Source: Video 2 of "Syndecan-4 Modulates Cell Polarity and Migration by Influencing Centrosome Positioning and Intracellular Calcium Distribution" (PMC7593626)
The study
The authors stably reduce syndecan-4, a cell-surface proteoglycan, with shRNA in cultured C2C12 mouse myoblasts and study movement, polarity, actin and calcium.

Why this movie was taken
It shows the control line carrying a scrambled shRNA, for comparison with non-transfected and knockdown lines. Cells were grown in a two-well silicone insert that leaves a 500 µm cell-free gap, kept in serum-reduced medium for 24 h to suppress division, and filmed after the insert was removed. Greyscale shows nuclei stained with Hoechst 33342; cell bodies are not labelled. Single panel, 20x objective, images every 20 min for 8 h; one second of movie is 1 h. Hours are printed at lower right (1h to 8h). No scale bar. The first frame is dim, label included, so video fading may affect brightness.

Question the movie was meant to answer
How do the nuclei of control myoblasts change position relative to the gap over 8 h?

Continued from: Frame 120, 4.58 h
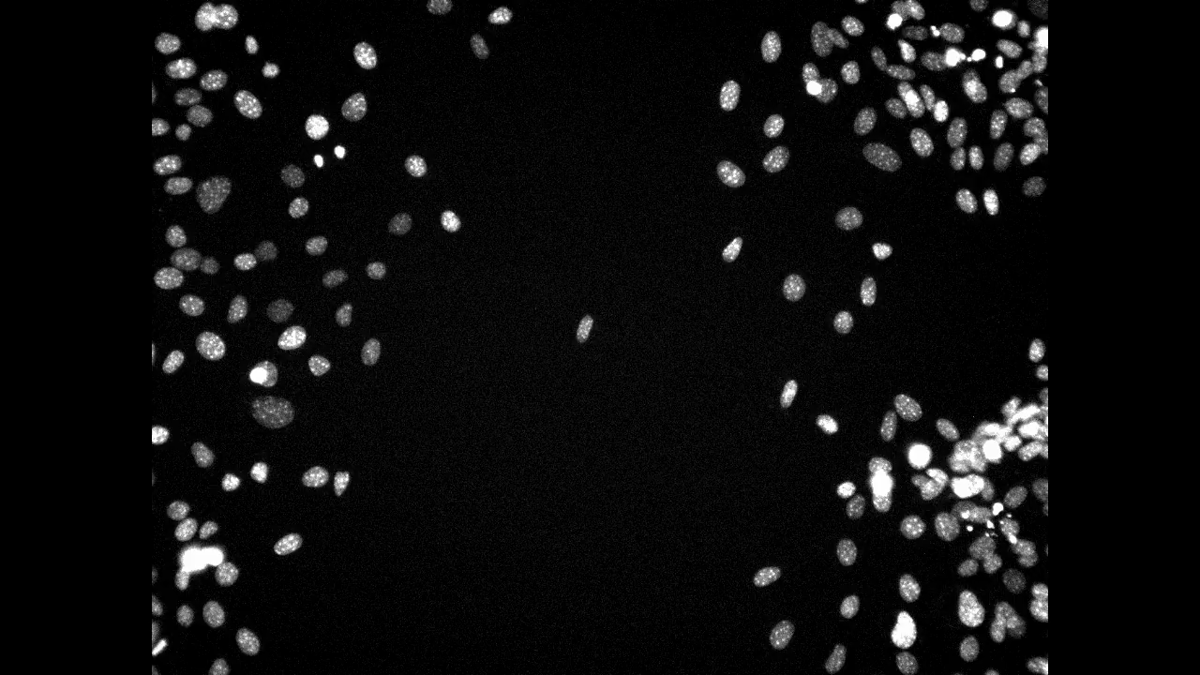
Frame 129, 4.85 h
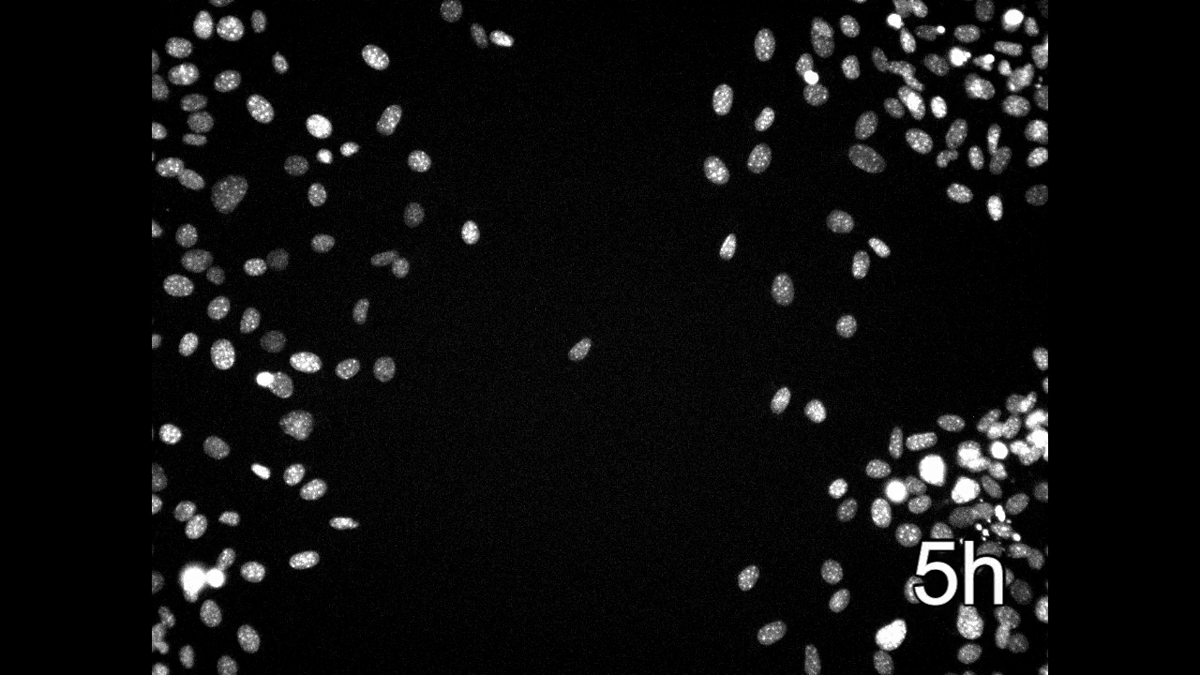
The retracted patch is beginning to re-spread. Several nuclei that overlapped in the heap now lie side by side, in focus and with ordinary speckled chromatin, so much of its intensity came from stacking and many of its cells kept intact nuclei. These cells are probably rebuilding adhesions and flattening. A few large, rounded intense bodies persist, which may be cells still piled up or dying. The hole itself remains essentially empty, and the cells bordering it have not refilled it within this single imaging step.

The leading cells ahead of the tear mostly kept moving gapward, so losing the sheet behind them did not stop migration, although one moved mainly along the gap. Much of the sparse front advanced too, while the lone leader moved mostly along the gap and slightly backward.

In the upper sparse sheet, two small condensed sisters have enlarged, dimmed and stayed paired, supporting completed mitosis. Near the top, two touching nuclei have separated, which favours neighbouring cells over a binucleate one.

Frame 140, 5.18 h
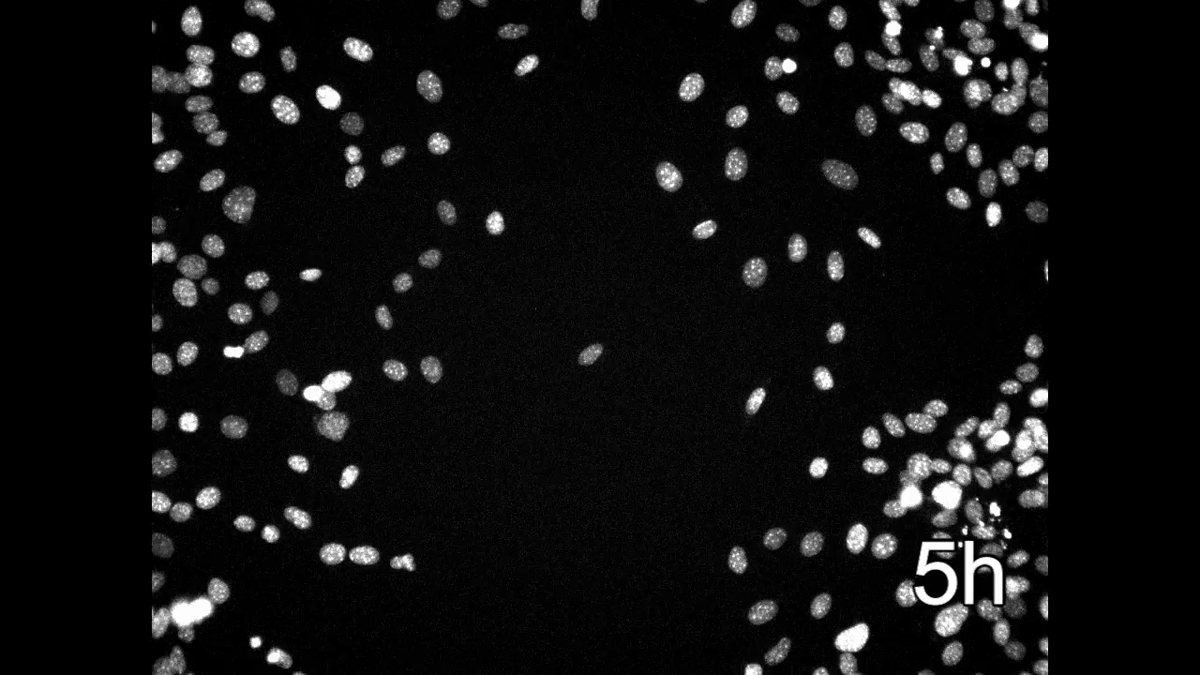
Both sheets keep closing the gap, while the cells recovered from the tear re-spread. The heap has loosened: more of its nuclei lie side by side in focus, and fewer large intense bodies remain, so most of its cells probably survived the recoil. Its upper nuclei have edged toward the hole, but the interior is still empty. The dense sheet's leaders advance without a closed sheet behind them, so their own traction is the likeliest driver.

In the lower sparse sheet, three cells have moved gapward into a loose file. The foremost nucleus became lobed as it travelled, which fits deformation in a living cell better than fragmentation. The lone leader only crept forward. Another nucleus has entered mid-gap from beyond the upper edge; its sheet of origin is unknown.

Behind the file, an oval speckled nucleus condensed into a clumpy mass, then a compact two-lobed body, suggesting mitosis with separating chromosomes. The paired sisters in the upper sparse sheet have moved apart, with ordinary-looking chromatin, so recent division does not bar migration.

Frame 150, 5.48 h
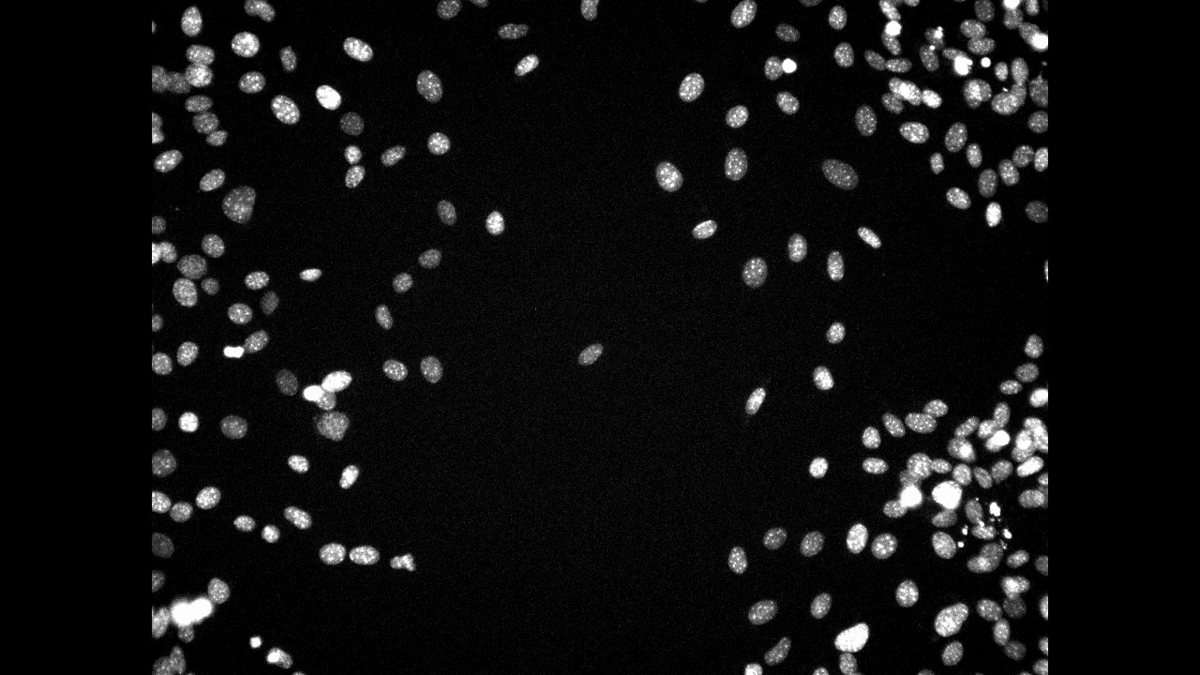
The myoblasts show no new movement: the lone leader, the file in the lower sparse sheet, the loosened heap and the compact two-lobed body all keep the same position and chromatin texture. As in the earlier still intervals, this one probably falls within a single held exposure, so it cannot show whether re-spreading continues or whether that body's chromosomes finish separating.

The fading label again uncovers cells just below the heap, and they still look attached. Most of their nuclei are in focus, oval and speckled; in mouse cells such speckles are chromocentres, clusters of AT-rich pericentromeric DNA that bind Hoechst strongly, and their presence fits intact interphase chromatin. Small, intense grains without this texture lie scattered among them, still favouring apoptotic fragments. Living and probably dying cells are therefore intermixed at the heap's lower edge, but whether the tear contributed to that death is unclear, since similar clumps were present before it.

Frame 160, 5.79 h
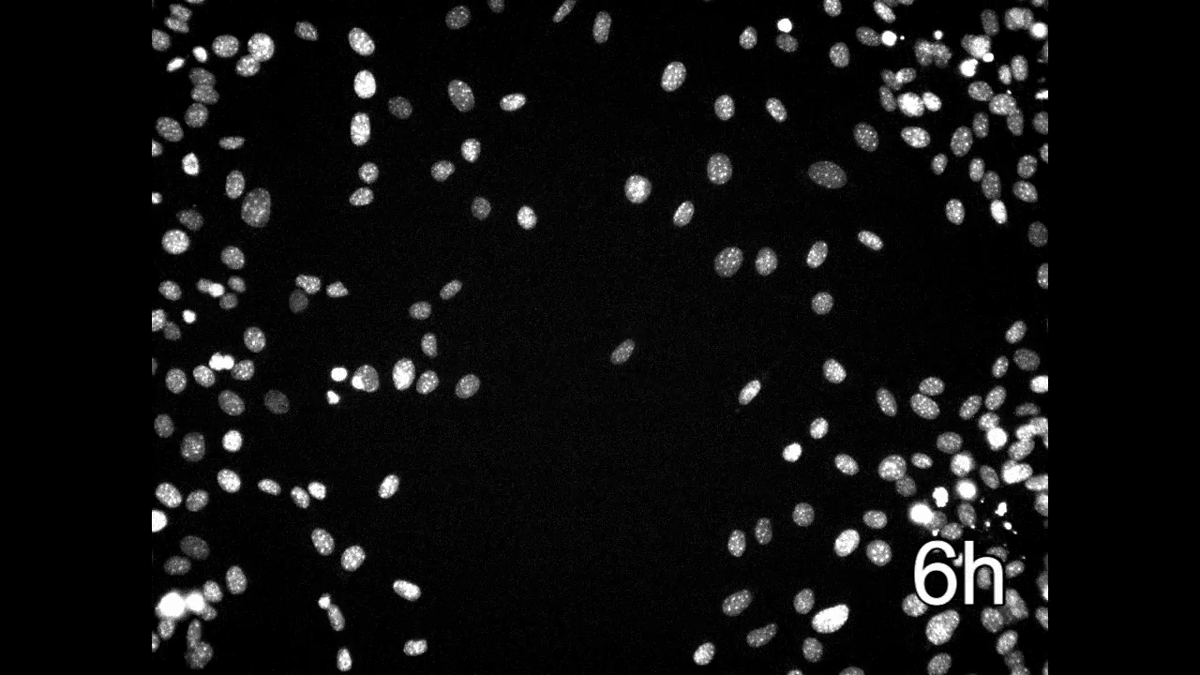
Both sheets are advancing strongly, and their front nuclei in the upper gap now lie about a third closer together. Cells behind the sparse front keep pace, and the lone leader has moved clearly toward the dense sheet. Most of the leaders cut off by the tear also moved gapward, supporting self-driven traction. The fronts' unlabelled protrusions may be nearing contact, but no nuclei have met.

The heap continues to loosen: its upper nuclei have moved toward the hole, probably re-spreading onto vacated substrate, though its interior stays empty. The lower sparse file has broken up. Its foremost cell turned along the gap and its lobed nucleus became a smoother oval, so the deformation was reversible and the cell alive.

In the sparse sheet, one compact two-lobed body stays condensed. Elsewhere, two intense bodies first separated and then shrank, with a third beside a neighbouring nucleus. That could be late mitosis, but the shrinkage and third body lean toward apoptotic fragmentation.

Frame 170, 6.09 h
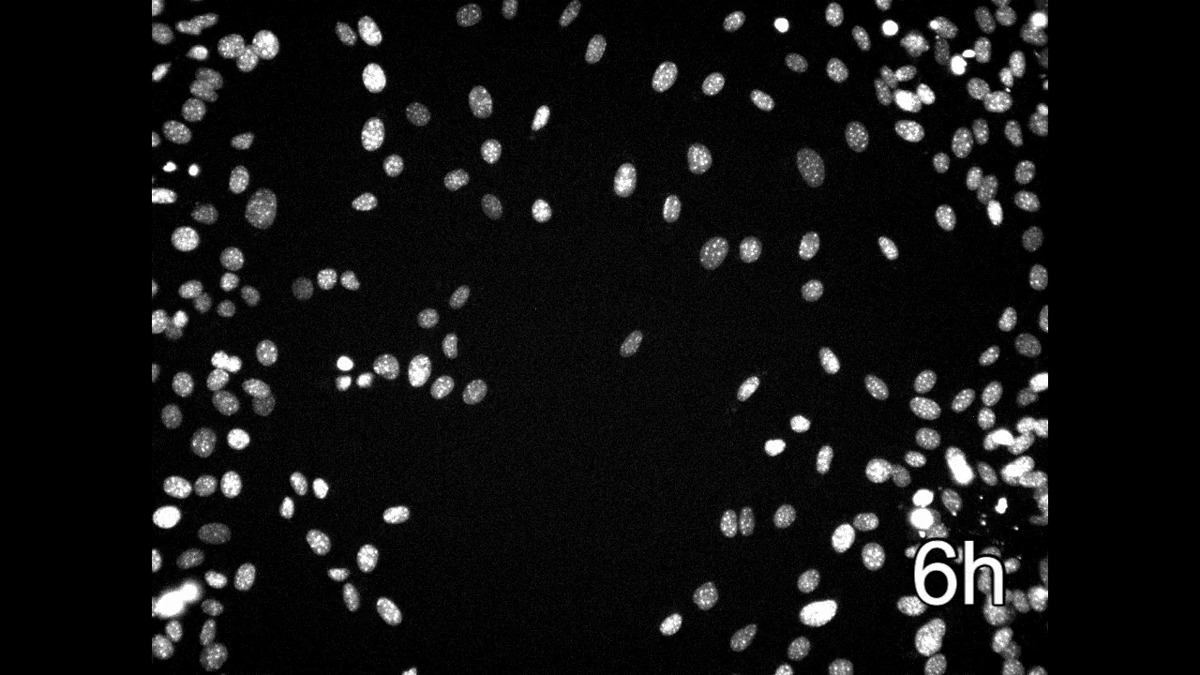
Both sheets keep closing the gap: where their fronts are nearest, the facing nuclei sit about a quarter closer after one imaging step. Nearly all the leaders isolated by the tear moved gapward, but one went back toward the hole. Cell-free substrate on both sides may weaken its directional bias. Nuclei bordering the heap and the upper rim also edged into the hole, narrowing it by about a seventh, probably as cells spread over the vacated substrate, though its centre remains empty. The lower dense margin advanced strongly, whereas several lower sparse cells moved along or away from the gap.

In the sparse sheet, the third intense body separated from its neighbour, whose nucleus looks intact. It and one other are now a similar, slightly dimmer pair, so late mitosis is more plausible than my fragmentation reading allowed. Farther behind the front, two compact bodies replaced a bright nucleus, probably another division. The two-lobed body has begun to enlarge and dim, with both lobes rounding, which fits two sister nuclei re-forming side by side rather than a dying cell.

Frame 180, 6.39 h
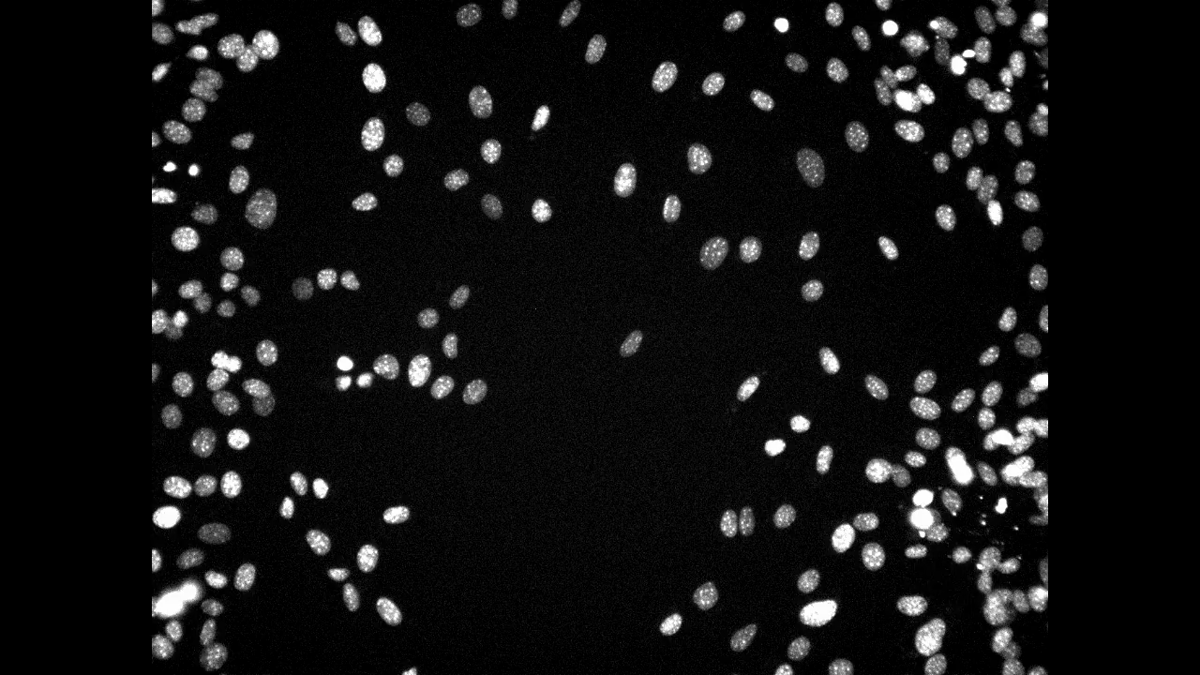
The myoblasts show no new movement: the facing front nuclei, the lone leader, the cells around the heap and the condensed bodies in the sparse sheet all keep the same position and chromatin texture. As in the earlier still intervals, this one probably falls within a single held exposure. It therefore cannot show whether the fronts keep converging, or whether the enlarging two-lobed body completes its return to interphase nuclei.

The fading label again uncovers cells below the heap, and most still look alive and attached, with focused, speckled interphase nuclei. Some stand apart with bare-looking substrate between them, while others form a touching chain and a larger overlapping group, with one small intense body lodged in the chain. That body could be an apoptotic fragment resting on or engulfed by a living neighbour. The overlap could reflect crowding left by the recoil; with cell bodies unlabelled, it is not evidence of fusion into myotubes.

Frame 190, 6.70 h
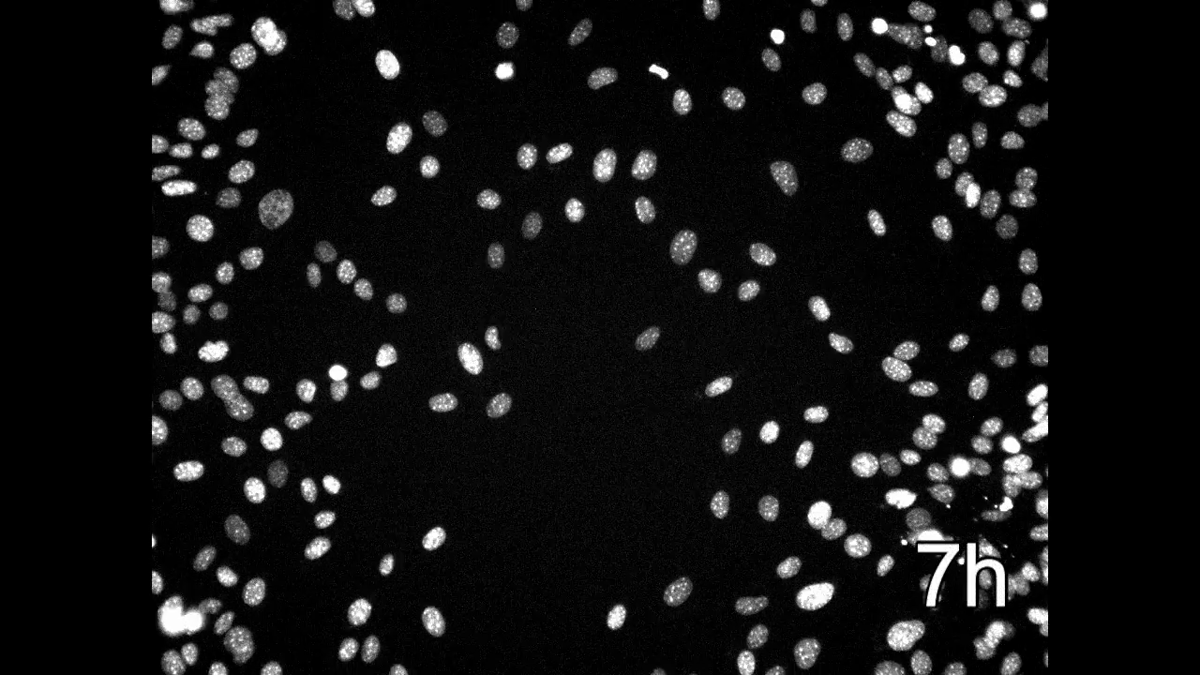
The two fronts are close to meeting in the upper gap. Over two imaging steps, the nearest facing nuclei there went from several nuclear lengths apart to roughly two, so their unlabelled protrusions probably already touch, though no nuclei have crossed. The lower gap narrowed by about a third as cells from both margins advanced, and the lone leader crept on. Most leaders ahead of the tear also moved gapward, while cells from both rims spread into the hole, which is now about a third narrower than at its widest.

Two front nuclei condensed, one into a narrow bar that fits a metaphase plate, the other into a compact mass.

In the sparse sheet, the two-lobed body has become a pair of touching, speckled nuclei, so that cell left mitosis alive. The slightly dimmer pair of intense bodies also became small, speckled nuclei, so fragmentation was the wrong reading for them; the third stayed intense and may be dying. Another compact pair deeper in that sheet, and one among the dense leaders, also decondensed and moved apart, consistent with sisters resuming migration.

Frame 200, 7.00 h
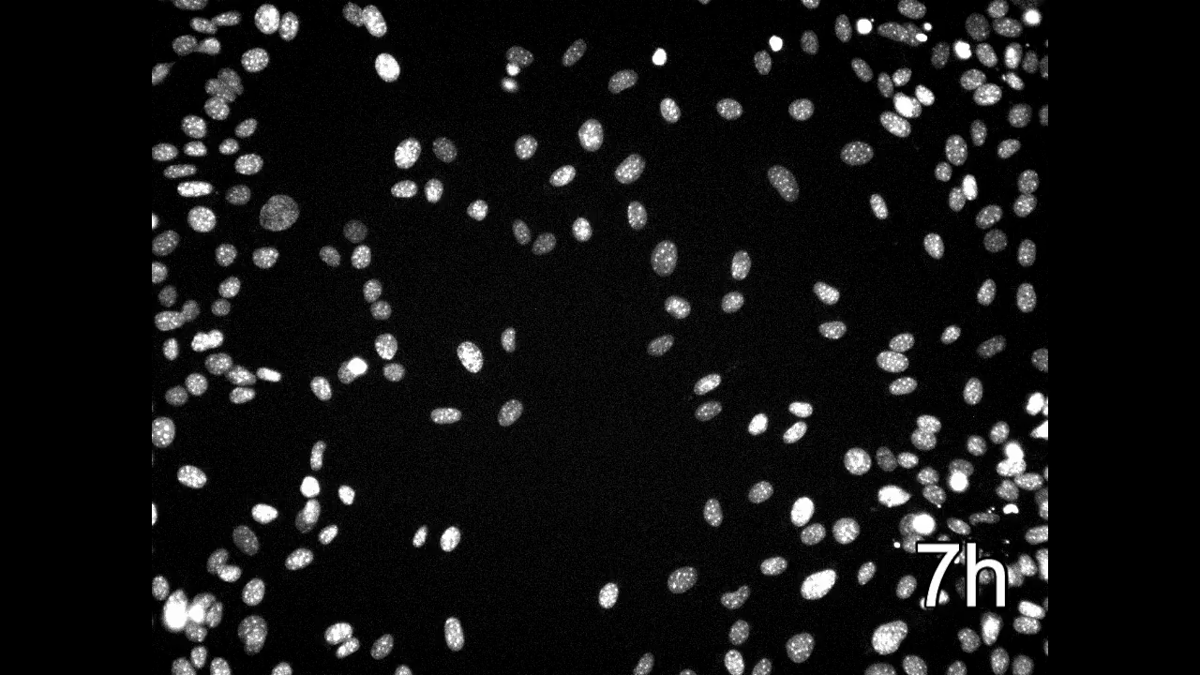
The fronts keep converging in the upper gap, where the closest facing nuclei are now less than about two nuclear lengths apart, though single-cell paths disagree. Several dense-sheet leaders below that point stepped well into the gap, whereas one far ahead of them backed up slightly. Two pale nuclei between the fronts also shifted relative to each other. Such changes could come from protrusions meeting and repolarising, as in contact inhibition of locomotion, but the cell bodies are unseen. The lower gap narrowed by roughly a sixth, with both margins contributing. The lone leader crept forward, and a dense-sheet nucleus now lies only about one and a half nuclear lengths from it. The hole behind the dense leaders has lost its clear outline: spaced-out nuclei now occupy it, at about half the number present before the tear.

The compact mass at the upper front became two small bodies, fitting anaphase or telophase. The bar-shaped nucleus instead became one compact rounded body, perhaps a metaphase plate that turned, though death remains possible. In the upper sparse sheet, an overlapping pair separated, indicating crowded neighbours.

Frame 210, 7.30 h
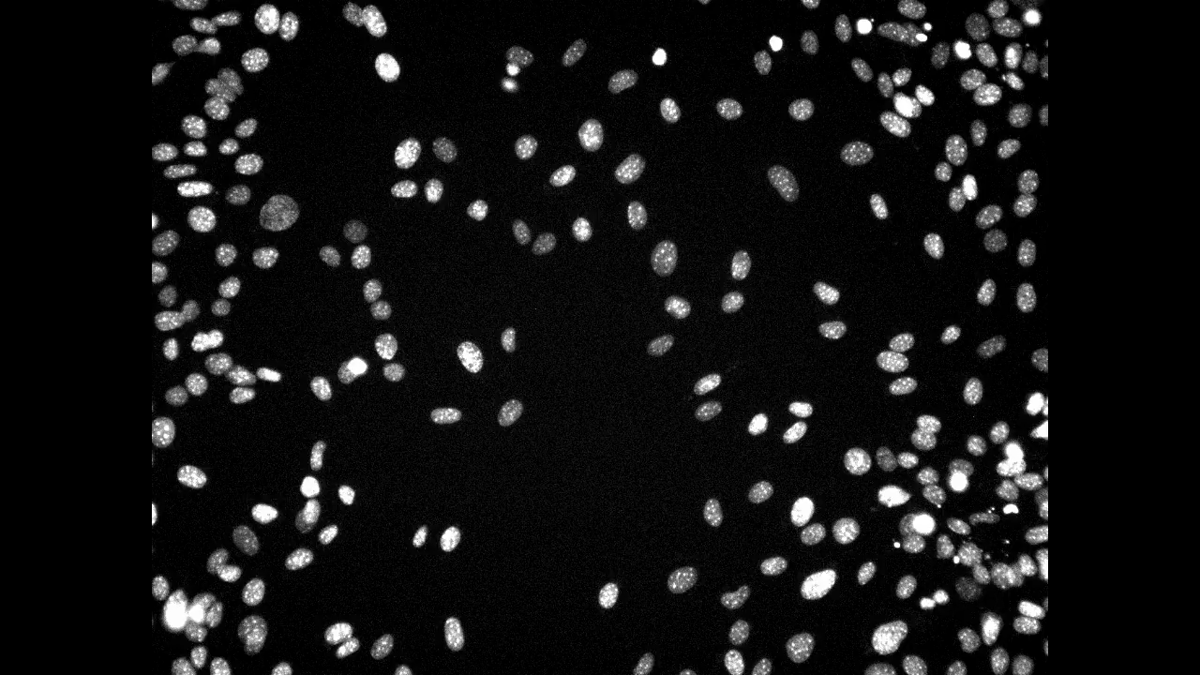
The myoblasts show no new movement: the facing front nuclei, the lone leader, the cells bordering the hole and the two small bodies at the upper front all keep the same position and chromatin texture. As before, this interval probably falls within one held exposure, so it cannot show whether the fronts make contact or whether those two bodies decondense into daughter nuclei.

The fading label again uncovers cells below the heap, most with speckled interphase nuclei, in a touching chain that runs into a crowded, overlapping cluster. These cells probably remain alive and attached, still packed some three hours after the tear.

Just below the chain lie two small, intense bodies of similar size, close together. They could be sister chromatin masses late in mitosis or apoptotic fragments. Since sisters elsewhere in this movie dimmed and enlarged over later exposures, that change would favour division here; persistent compaction would favour death.

